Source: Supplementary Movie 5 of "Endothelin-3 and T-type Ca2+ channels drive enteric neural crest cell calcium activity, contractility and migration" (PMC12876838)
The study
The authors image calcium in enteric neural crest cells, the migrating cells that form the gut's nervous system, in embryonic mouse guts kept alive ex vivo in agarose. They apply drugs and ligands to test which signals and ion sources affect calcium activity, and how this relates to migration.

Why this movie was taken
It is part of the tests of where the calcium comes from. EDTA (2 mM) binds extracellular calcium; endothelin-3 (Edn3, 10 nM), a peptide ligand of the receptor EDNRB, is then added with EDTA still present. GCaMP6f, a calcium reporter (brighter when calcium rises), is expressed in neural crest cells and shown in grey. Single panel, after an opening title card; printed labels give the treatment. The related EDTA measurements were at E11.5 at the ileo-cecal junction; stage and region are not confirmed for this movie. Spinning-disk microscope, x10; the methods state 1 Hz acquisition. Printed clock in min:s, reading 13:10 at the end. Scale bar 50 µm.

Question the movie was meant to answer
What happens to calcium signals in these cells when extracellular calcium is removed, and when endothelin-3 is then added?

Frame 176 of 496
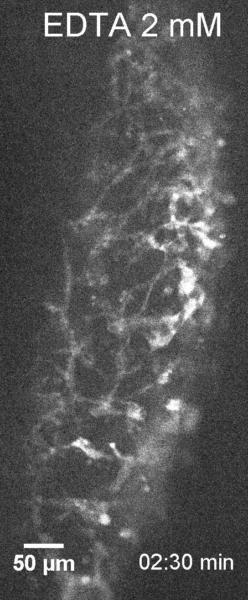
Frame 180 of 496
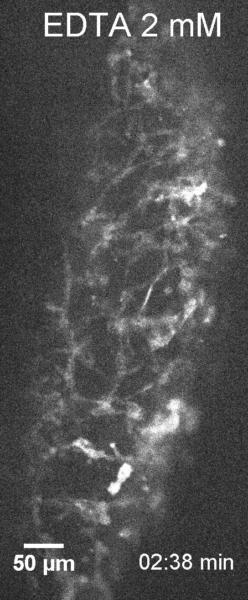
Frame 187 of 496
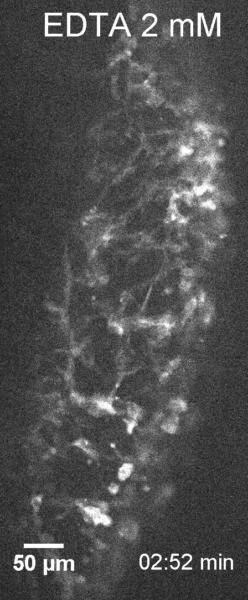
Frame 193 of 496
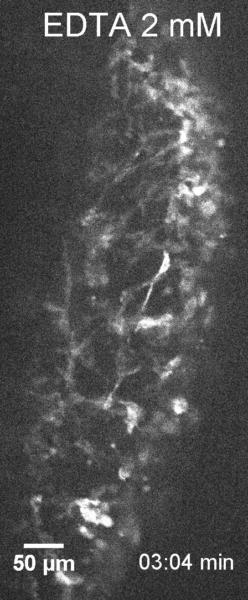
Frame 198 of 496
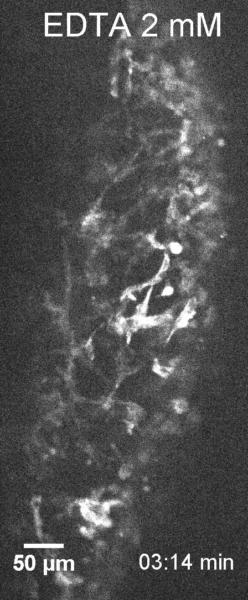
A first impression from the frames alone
The EDTA excitation and silencing may cross the gut as a moving band, in the same direction as the later Edn3 response. Seen: at 02:30 to 03:04 activity is strongest near one edge, by 03:14 it includes the middle, by 03:38 to 04:02 the opposite-edge chain is lit, and at 05:08 to 05:36 that far side holds most of the remaining activity while the first edge is already quiet. The Edn3 response minutes later also begins on the first edge. Inference: chelator may enter mainly from that side, so each cell passes through an excitable intermediate-calcium window and then falls silent. This would explain excitation and silencing with one process and weakens a handling shock, which should act everywhere at once. The lower cluster and some scattered cells do not fit the order.

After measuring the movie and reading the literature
EDTA excites, then silences, edge to edge
In the one filmed mouse embryo gut given a calcium-binding chemical, the migrating nerve-forming cells near one edge became overactive and then fell silent before those at the other edge, probably because the chemical soaked in from that side.

Three things are missing. Only one EDTA gut is filmed; extracellular calcium was not measured; no mock addition or tracer exists. The order is seen, the cause inferred.

Migrating enteric neural crest cells fire spontaneous calcium transients. The paper uses EDTA to show they need outside calcium and plots the endpoint, complete cessation. The movie shows how the tissue gets there.

Seen. In the first half minute of EDTA, firing rises 5.4 fold along the right edge and stays near control along the left. The centre of activity then moves from 0.70 to 0.25 of the gut's width in about three minutes. Peak and last-event times increase with distance from the right edge in 8 of 8 bands, about 0.6 s per µm; the control stretch has a weak opposite slope. 284 of 307 right-side tiles stop before the left-side median. Firing rises in 230 and falls in 81 of 323 control-active tiles, against 168 up and 185 down of 366 within control; 506 of 520 later go quiet. Edn3, added next, starts at the same edge and moves the same way, though far-side timing is censored.

Not a clean band. A surge at 3:30-3:56 involves every strip, the active period lengthens away from the edge, and at the loosest threshold far strips rise early about 2 fold. The lower cluster does follow the order.

Inferred. Arrival from the more exposed edge fits best. In a second gut, with endothelin signalling blocked, ATP sweeps in from the convex edge, and a separate structure across the gap lights early. In a third, E12.5 EDN3 starts at both edges, weakly. Methods place drugs far from agarose-embedded guts. Counter-evidence: Movie 4's untreated stretch shows some last-event order (rho 0.40), and ATP crosses much faster, which needs a dose argument. Regional sensitivity remains possible.

An excitable window at intermediate calcium would explain excitation then silence, and lowered divalents excite cortical neurons (PMC8163501). EDTA also affects magnesium and adhesion, so this stays at 40%.

Value. The crossing is probably ordinary drug delivery; it warns that early responses in this preparation depend on position. What the paper's opened text and figures leave out is excitation before silence. Test: graded low calcium with an extracellular calcium dye from a known side, beside a mock addition.

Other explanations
1. REGIONAL DIFFERENCE (more baseline activity at the antimesenteric border, Fig S3): about 15% as sole cause. For: right-centre strips more active in control, 0.76 of tiles against 0.21 at far left. Against: left tiles also become excited, later (71 of 78 far-left tiles up), and the more active side stops first; the ATP sweep starts from near silence under EDNRB block, though a regional purinergic difference is not excluded.
2. CELL-TO-CELL WAVE: about 5% for EDTA. For: ATP can drive ENCC waves, and the authors call the ATP and E12.5 events pan-ENCC waves. Against: repeated asynchronous events over minutes; the separated structure in Movie 8 lights with the edge.
3. HANDLING SHOCK: below 5% for the order. Against: at the main and strict thresholds the far strips stay at or below about control level in the first 30 s (0.4-1.1 fold) while the near edge is up 5.4-6.2 fold. For: at the loosest threshold far strips rise 1.7-2.1 fold, and the surge is gut-wide, so a small shock component stands. No mock addition exists.
4. FOCUS, DRIFT, DETECTION: about 3%. A slight tilt at the splice cannot be ruled out; one fixed dot varied.
5. SPONTANEOUS DRIFT: below 5%. Against: control slope has the opposite sign; Movie 1 peak rho -0.01 (43 tiles). For: Movie 4 control last-event rho 0.40 (470 tiles), so last-event order alone is a weak measure.

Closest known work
NEAREST: PMC8163501 (opened). Same: lower external divalents raise firing, within about 15 s. Differs: cortical neurons, partial reduction, sodium-channel mechanism; the source says tetrodotoxin did not modify ENCC activity. Left as new: excitation then silence in migrating enteric neural crest cells, in spatial order, in one gut.
PMC12876838 (source, opened): silencing and EDN3 response only.
PMC8988149 (opened): considers diffusion time into islets and argues against it as limiting; different tissue, opposite conclusion.
Abstracts only: PMC5640625 (astrocyte waves by gap junctions and ATP); PMC2638024 (cyclopiazonic acid transiently raises then stops events); PMC11363105 and PMC11458798 (embryonic gut calcium imaging, no EDTA front mentioned). Hao et al., cited by the source for ENCC waves, was not opened.

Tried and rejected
Two-sided entry of EDTA: rejected (nearest-edge rho 0.06-0.09); partly fits E12.5 EDN3. Progression along the gut: weak (EDTA rho -0.10 to -0.24). Shared cell-intrinsic order: no residual correlation. My first excitation count (459 of 520 up) was biased: tiles were chosen on EDTA activity and EDTA had more windows; replaced by the matched counts. Time to fall below half control is unreliable at loose and strict thresholds because of stray late events. E11.5 EDN3 in Movie 3 not testable. No diffusion constant was fitted: start time, gel depth and thresholds are unknown. Searches for chelator-induced excitation gave no direct match.

